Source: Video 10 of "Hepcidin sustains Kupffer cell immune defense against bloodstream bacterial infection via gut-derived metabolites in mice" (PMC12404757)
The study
The authors infect mice through the bloodstream with bacteria and use intravital confocal microscopy of the liver to test whether hepcidin, the hormone that controls systemic iron, affects how Kupffer cells (the macrophages resident in liver sinusoids) deal with circulating bacteria. They compare wild-type and hepcidin-1 knockout (Hamp1-/-) mice and manipulate gut microbes, metabolites and diet.

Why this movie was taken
It belongs to the dietary iron experiment. Lack of hepcidin can cause iron overload, so Hamp1-/- mice were fed a standard or a low-iron diet for 4 weeks, then infected with GFP-labelled E. coli. Left panel: Hamp1-/- on standard diet (Std). Right panel: Hamp1-/- on low-iron diet (Low). Both show liver in living mice. Blue: Kupffer cells; green: E. coli-GFP. The printed clock runs from 00:00:00 to 00:25:00, probably h:min:s (25 min), but its format is not stated. No scale is given.

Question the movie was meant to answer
Does the diet change how many circulating bacteria the Kupffer cells of Hamp1-/- mice capture, and how does this develop over time?

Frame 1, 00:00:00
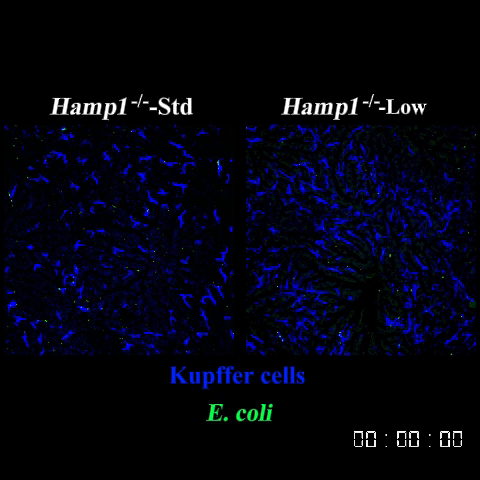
Kupffer cells are filtering bacteria from the blood in both livers. These macrophages sit inside the sinusoids, the slow-flowing capillaries between plates of hepatocytes, and extend processes into the lumen. From other work, they arrest bacteria under flow with receptors such as CRIg, and capture of Gram-negative bacteria like E. coli depends largely on complement C3 coating the microbe (PMC13722319). In the low-iron animal, sinusoids converge on a dark, unlabelled space, probably a central vein, with fewer Kupffer cells immediately around it; known zonation places more of them upstream, near portal inflow.

Hepcidin normally makes cells degrade the iron exporter ferroportin. Without it, iron loads plasma and liver, while liver and spleen macrophages become iron-poor (PMC5650979). The low-iron diet tests whether that excess iron explains any capture defect in the knockout.

Few bacteria are present yet: about 50 E. coli-GFP spots in the standard-diet field and about 40 in the low-iron field. More than half touch or overlap a labelled Kupffer cell, far more than chance overlap would give, so some are probably already bound, especially on the standard diet; the rest could be in transit or attached elsewhere. The faint GFP-channel texture along the hepatocyte plates is probably autofluorescence. Labelled Kupffer cells cover about 1.7 times more area in the low-iron field, but one field cannot separate diet from location or staining, and their number will influence total capture.

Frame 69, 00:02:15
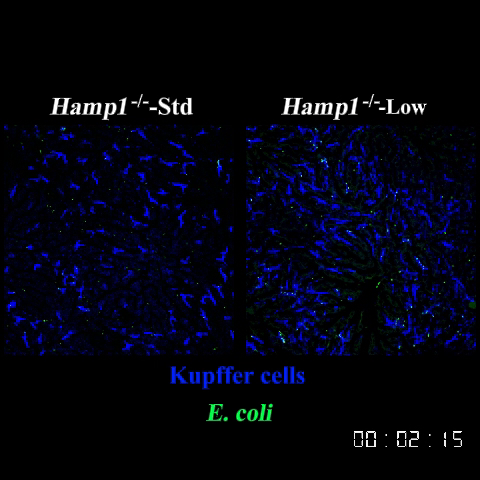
Kupffer cells in the low-iron liver are now catching E. coli and holding on to them, while those on the standard diet add almost none. Between about 00:30 and 02:15 the bacteria held on Kupffer cells rise from about 27 to 67 in the low-iron field, but only from about 15 to 18 on the standard diet. Beside the probable central vein, one elongated low-iron Kupffer cell gains a row of bacteria from about 00:30 and still carries it at 02:15. Others, including cells farther upstream, add bacteria one or a few at a time. The cells themselves stay in place, so the bacteria are brought by blood flow. Accumulation over seconds to minutes fits surface binding; bacterial division would be too slow.

In the standard-diet liver, most spots off Kupffer cells change position or vanish between time points, as expected of bacteria in transit. Bacteria are therefore reaching this tissue, but few stick. The slight early excess there did not reflect better capture.

Denser Kupffer cells, covering 1.7 times more area, cannot alone explain a more than tenfold larger gain, so binding per cell, probably through receptors or complement opsonization, also differs. Passing bacteria look similar in number, to about twice as many on low iron depending on how faint a spot is counted, so delivery probably explains only part. Blood speed is unknown, and engulfment is not resolved.

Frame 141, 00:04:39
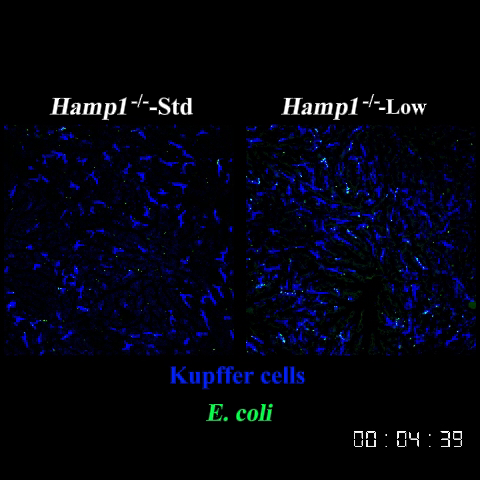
Kupffer cells in the low-iron liver are catching at their fastest, at over 20 bacteria a minute in this field, and release almost none: the number held nearly doubles, from about 67 to 123. The elongated cell near the probable central vein carries its row of bacteria throughout, so this attachment withstands flow for minutes. Farther upstream, one cell's small group nearly triples in E. coli-GFP signal between two successive images 8 seconds apart, at about 04:00, and stays that way. So sudden a gain suggests that an aggregate arrived whole, or several bacteria together. Most other gains are single spots, and many cells still carry none.

By contrast, spots off Kupffer cells near the vein appear and vanish, consistent with bacteria escaping toward the outflow even here.

On the standard diet, a few Kupffer cells hold their early catch, including one that stays loaded throughout, but the total rises only from about 18 to 23 while bacteria still pass through, and one or two bound bacteria are lost. These cells can therefore bind E. coli; the shortfall probably lies mainly in how often contact becomes firm attachment, though sparser cells or differing delivery could contribute. Killing cannot be judged, since GFP persists in captured bacteria.

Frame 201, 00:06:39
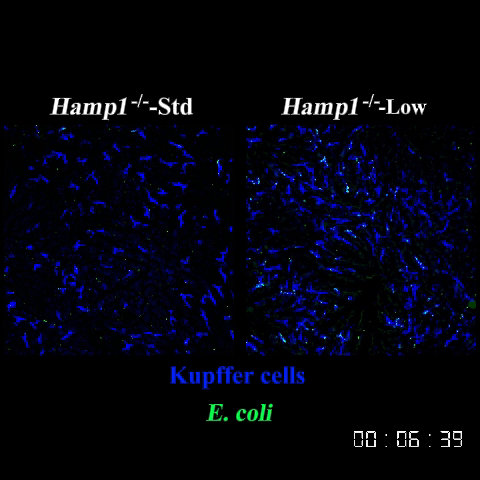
Kupffer cells in the low-iron liver are still adding bacteria, but more slowly: the number held rises by about a quarter in these two minutes, from about 123 to 152, roughly 15 a minute compared with over 20 before, and essentially none are lost. The row of bacteria on the elongated cell, a second row on the other side of the probable central vein, and the upstream cluster all stay in place. One cell upstream of the vein goes from about one bacterium to a close pair by 05:39 and keeps both. Saturation is an unlikely cause of the slowdown, because many cells remain empty.

Falling supply is more plausible: bacteria in transit off Kupffer cells have fallen to less than half of their number in the first minutes, as expected if the blood is being cleared. The hepatocyte background also dims, so faint ones could be missed, but captured bacteria do not dim with it.

On the standard diet, single bacteria still appear and disappear between Kupffer cells, while the number held creeps from about 23 to 29. Most bound bacteria stay, but one that settles on a cell at about 05:30 is gone within two minutes, so attachment here is mostly but not always firm. The difference between diets still lies chiefly in initial capture. Stable position alone cannot show whether bacteria have moved from surface to phagosome.

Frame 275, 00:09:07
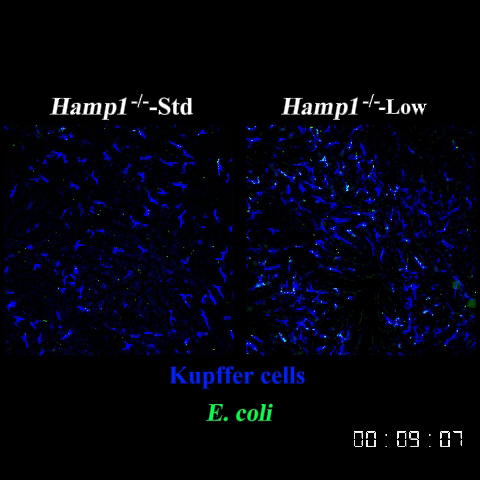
Kupffer cells in the low-iron liver keep nearly everything they have caught and add bacteria more slowly, about seven a minute, to reach about 169. Beside the row on the far side of the probable central vein, one capture can be followed: a bacterium arrives on a neighbouring process at about 07:28, shifts along it in the next image and is fixed by 07:44, so firm attachment took about 16 seconds. The elongated cell's row and the upstream cluster stay put. Bacteria in transit off Kupffer cells are now down to about a quarter or less of their early number, which strengthens falling supply as the cause of the slowdown.

On the standard diet, most loaded cells keep their cargo but there is no net gain: about 27 bacteria are held, and one attached from about 06:50 to 08:30 is lost. Single bacteria still come and go between Kupffer cells, somewhat fewer than at first but far less depleted than on low iron. This fits bacteria persisting in blood that these cells clear poorly, though some may be resting on endothelium.

In the low-iron liver, a round, diffuse body brightens from about 07:51 beside a similar one that has been brightening slowly. Its cell-like size and smooth signal suggest an autofluorescent cell, perhaps drifting into focus, rather than bacterial capture.

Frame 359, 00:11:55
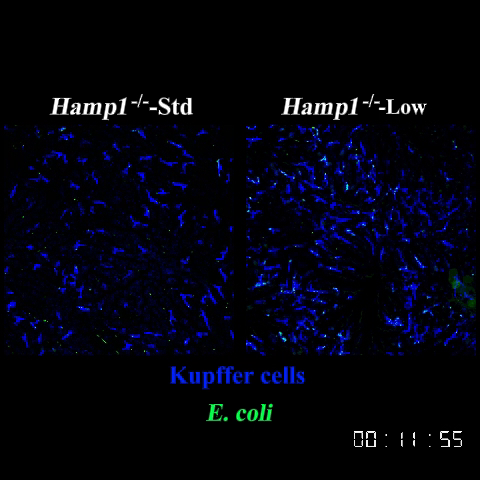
Kupffer cells on the standard diet are now slowly gaining bacteria: those held rise from about 27 to 41 in these three minutes, spread over several cells, while earlier cargo mostly stays. These cells can bind E. coli firmly, but take many minutes to collect what the low-iron cells took in less than two. Unbound bacteria still change position around them, and at 11:55 a few appear as short streaks that are gone in the next image, probably because blood carried them along during the scan, so bacteria are evidently still circulating here.

In the low-iron liver, Kupffer cells are levelling off at about 170–180 held bacteria: the rows on both sides of the probable central vein and the upstream cluster persist. Bacteria in transit are down to about a tenth of their early number by 11:55. Captured bacteria have lost little brightness, so this drop cannot be fading alone and fits a blood supply largely cleared. About two-thirds of labelled cells carry bacteria here, against about a quarter on the standard diet, so the contrast exceeds the difference in cell number.

Beside the two diffuse bodies in the low-iron liver, neighbouring cell-sized areas brighten in turn from about 09:40, and the patch is largest by about 10:40, while the first edge body dims. Nearby Kupffer cells stay in place and focus, so a cell drifting into focus now looks unlikely. The patch probably consists of hepatocytes, perhaps injured ones becoming more autofluorescent or taking up released GFP. It should not be counted as capture, and its cause is unresolved.

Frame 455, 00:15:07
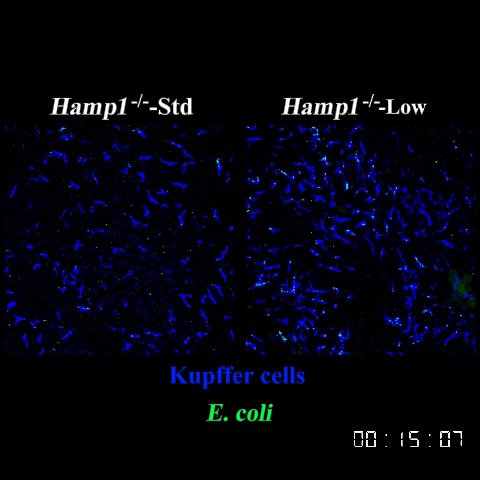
Kupffer cells in the low-iron liver have settled into holding their catch: the rows of bacteria beside the probable central vein and the upstream cluster all persist, with no clear net gain. Occasional bacteria still appear off Kupffer cells for a single time point, so blood here is probably depleted of bacteria rather than sterile. At least one off-cell bacterium near the vein stays almost in place throughout, so some may be attached to endothelium or to an unlabelled cell.

On the standard diet, single bacteria remain numerous between Kupffer cells at 15:07 and many change position, while stable new captures stay rare. Free bacteria persisting this late fit poor capture rather than lack of supply.

The diffuse patch in the low-iron liver stops spreading and partly dims, but a fainter, similar body emerges upstream of the vein by 15:07. Some patch cells show a darker round centre, perhaps a nucleus, which supports a cytoplasmic signal in hepatocytes; its cause remains unknown.

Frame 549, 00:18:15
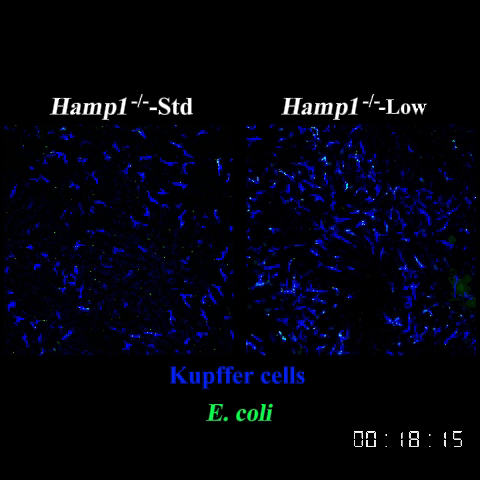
Kupffer cells in the low-iron liver can still capture bacteria this late, although they mostly hold what they have. One cell upstream of the probable central vein, already carrying a pair, is joined by further bacteria at 17:43; within one more image they settle as a group of about three that it keeps at 18:15, while the established rows and upstream cluster persist. With binding capacity evidently left, limited supply remains the better explanation for the slow gain. One or two bacteria appear within the dark vein space at about 16:35 and again at 17:28, each time gone by the next image or two, consistent with a small fraction escaping capture and leaving in the outflow.

On the standard diet, free bacteria still change position between Kupffer cells, while most loaded cells keep their cargo and the total gains little. One bacterium that had been held at the tip of a Kupffer cell for nearly two minutes is gone by about 18:00, so attachment here can still fail late.

In the low-iron liver, the faint diffuse body upstream of the vein fades, and another brightens near the main patch by 17:43. Such rise and fall within minutes makes steady GFP accumulation less likely; a transient change in hepatocyte autofluorescence or membrane integrity is possible.

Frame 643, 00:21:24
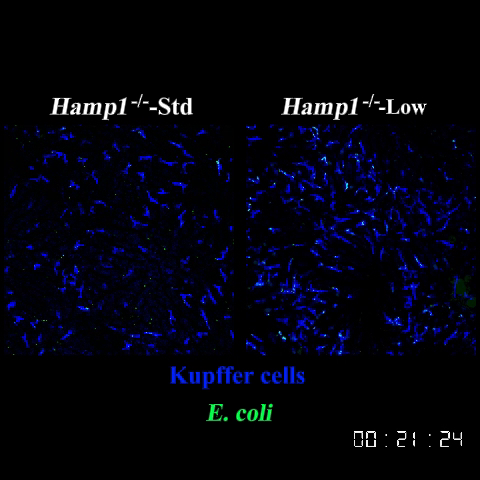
Kupffer cells in both livers are close to a steady state: those on the low-iron diet hold their catch, and those on the standard diet add only a few bacteria, to about 50, while others keep passing. In the low-iron liver, the upstream cluster, the rows and nearly all loaded cells persist, with hardly any bacteria between cells. One bright streak crosses beside a loaded cell near the probable central vein at 20:40 and is gone 8 seconds later, so an occasional bacterium or clump still passes without being caught. Captured spots are only slightly fainter than three minutes before, part of a slow dimming since about 10:00 that the Kupffer cell label and hepatocyte background share. That points to focus change or bleaching; acidifying phagosomes can also dim GFP, but nothing here shows killing.

On the standard diet, most free bacteria still change position, but several spots away from labelled Kupffer cells stay put throughout. Bacteria can therefore lodge elsewhere, probably on endothelium or unlabelled cells, so not every off-cell spot is circulating. One Kupffer cell loses a bacterium at about 19:00 after holding it for roughly three minutes.

The diffuse hepatocyte-like patch in the low-iron liver shrinks and dims, again favouring a transient change over steady uptake of GFP.

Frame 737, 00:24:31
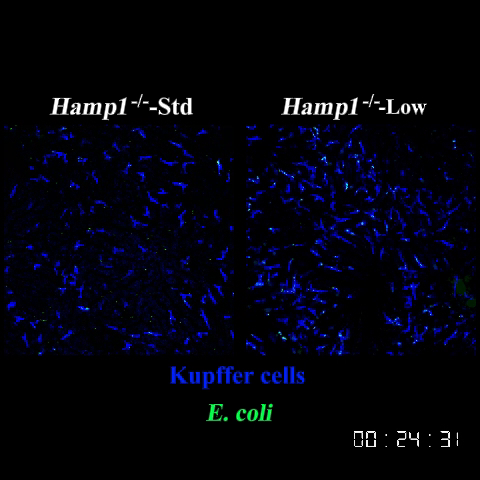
Kupffer cells on the low-iron diet finish with a large bound catch, about 168 bacteria as before, while those on the standard diet carry about 40, somewhat fewer than three minutes earlier. That late decrease is partly fading of weak spots, but a few bacteria may have detached. In the low-iron liver, the rows beside the probable central vein and the upstream cluster persist without clear net gain. The vein-side row shows no recovery in brightness: captured bacteria as a whole have dimmed by about a quarter since 10:00, in step with the Kupffer cell label, which fits gradual focus change or bleaching more than phagosomal quenching, although quenching is not excluded.

The lasting contrast, early capture followed by stable retention, is consistent with dietary iron impairing capture in the knockout. It does not show how: iron could act on Kupffer cells directly, on opsonins, or through gut microbes and their metabolites. Denser labelled Kupffer cells in this single low-iron field account for only part of it: near 22:00 about two-thirds of them carry bacteria, against about one-third on the standard diet, with about twice as many bacteria per labelled area. Killing is unmeasured.

The diffuse hepatocyte-like patch is fainter but still present, its cause unresolved.

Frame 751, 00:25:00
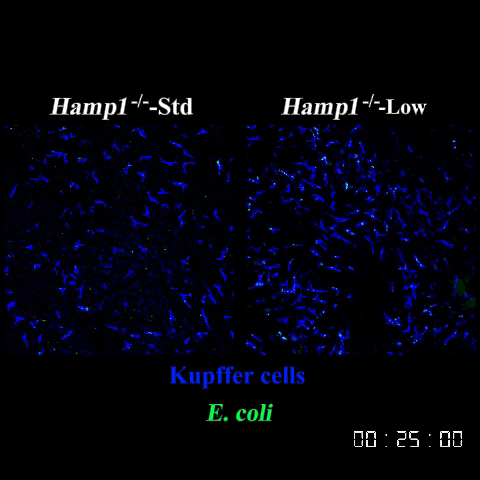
Kupffer cells in both livers end the recording in the state they had already reached; half a minute brings no clear net capture or release. In the low-iron liver, the vein-side rows and the upstream cluster stay in place. On the standard diet, the loaded cells keep their cargo, while most spots between Kupffer cells still change position.

One standard-diet bacterium appears away from any labelled Kupffer cell at about 24:39 and stays there to the end, while another off-cell spot, present at 24:31, disappears. Some bacteria therefore pause in the sinusoid without being caught by a labelled macrophage, perhaps on endothelium or where flow is slow. In the low-iron field almost no moving bacteria remain, so the two bloodstreams appear to differ in how far they have been cleared.

Overall, the movie supports more early capture with stable retention on the low-iron diet. Low-iron cells are more numerous, but also carry bacteria about twice as often per cell, so density alone does not explain the contrast; this one pair of fields still cannot exclude differences in location or delivery.

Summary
Kupffer cells line the liver sinusoids and catch bacteria from passing blood. At 00:00:00 the hepcidin-knockout livers on both diets held few E. coli-GFP. Kupffer cells on the low-iron diet then captured fast, holding about 27 bacteria at 00:30, 67 at 02:15, 123 at 04:39, 152 at 06:39 and 170–180 by 11:55. They formed rows beside the probable central vein, and an upstream cluster arrived in one 8-second step at about 04:00. The rate fell step by step as bacteria in transit dropped to about a tenth by 11:55. About a third of the cells stayed empty and captures still occurred at 17:43, so falling supply explains the plateau better than saturation.

On the standard diet, Kupffer cells held about 15–20 bacteria at the start and gained slowly, reaching 41 by 11:55 and about 50 by 21:24. Bacteria kept passing until 25:00, and streaks at 11:55 show flow, although some bacteria paused away from labelled cells. Most bound bacteria stayed on both diets, but several standard-diet ones left after minutes. The difference therefore lies mainly in initial firm attachment, probably through receptors or complement, with slightly weaker retention. Engulfment and killing were not resolved.

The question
Answered for these two fields. Kupffer cells of the low-iron knockout hold about five to six times more bacteria at 06:39 and about four times more from 11:55 onward, the gap narrowing as standard-diet cells slowly catch up. The contrast develops within minutes. Labelled Kupffer cells cover 1.7 times more area on low iron, but this explains only part: about two-thirds of them carry bacteria, against a quarter to a third on the standard diet. Early passing bacteria were similar in number to about twice as many on low iron, so delivery is also an unlikely sole cause, though blood speed is unmeasured.

This is consistent with excess dietary iron contributing to poor capture. However, the movie shows one field per diet. Without a wild-type liver here, it cannot show whether capture is restored to normal, nor whether iron acts directly or through gut microbes. Another movie of this study shows untreated wild-type cells holding about twice as many bacteria as knockout cells, but counts cannot be compared across recordings.

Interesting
1. Kupffer cells are denser in the low-iron field from the first frame. Iron loading might reduce their number or marker expression, but location or staining could explain it. Confidence is low. Count F4/80- and CLEC4F-positive cells across whole lobes from several mice, and express capture per cell.

2. Low-iron Kupffer cells load unevenly: some hold several bacteria by 06:39 while about a third are still empty near 22:00. The unevenness is clear; its cause, perhaps local flow, receptor level or lobular position, is a guess. Combine flow tracers with CRIg staining, then give a second, differently labelled bacterial dose to see whether empty cells can bind.

3. Some standard-diet bacteria detach from Kupffer cells after one to three minutes, rarely seen on low iron even among equally faint spots. This could reflect weak complement-dependent binding before engulfment; numbers are small. Track single bacteria at higher speed and stain surface-exposed ones to measure internalization.

4. Hepatocyte-like cells in the low-iron liver brighten in turn from about 07:51, form a patch that is largest near 10:40 and partly fade by 25:00. This could be transient injury, altered autofluorescence or uptake of released GFP. I am fairly sure it is not bacterial capture, but unsure of its cause. Test with spectral imaging, a membrane-integrity dye, and uninfected or unlabelled-bacteria controls.

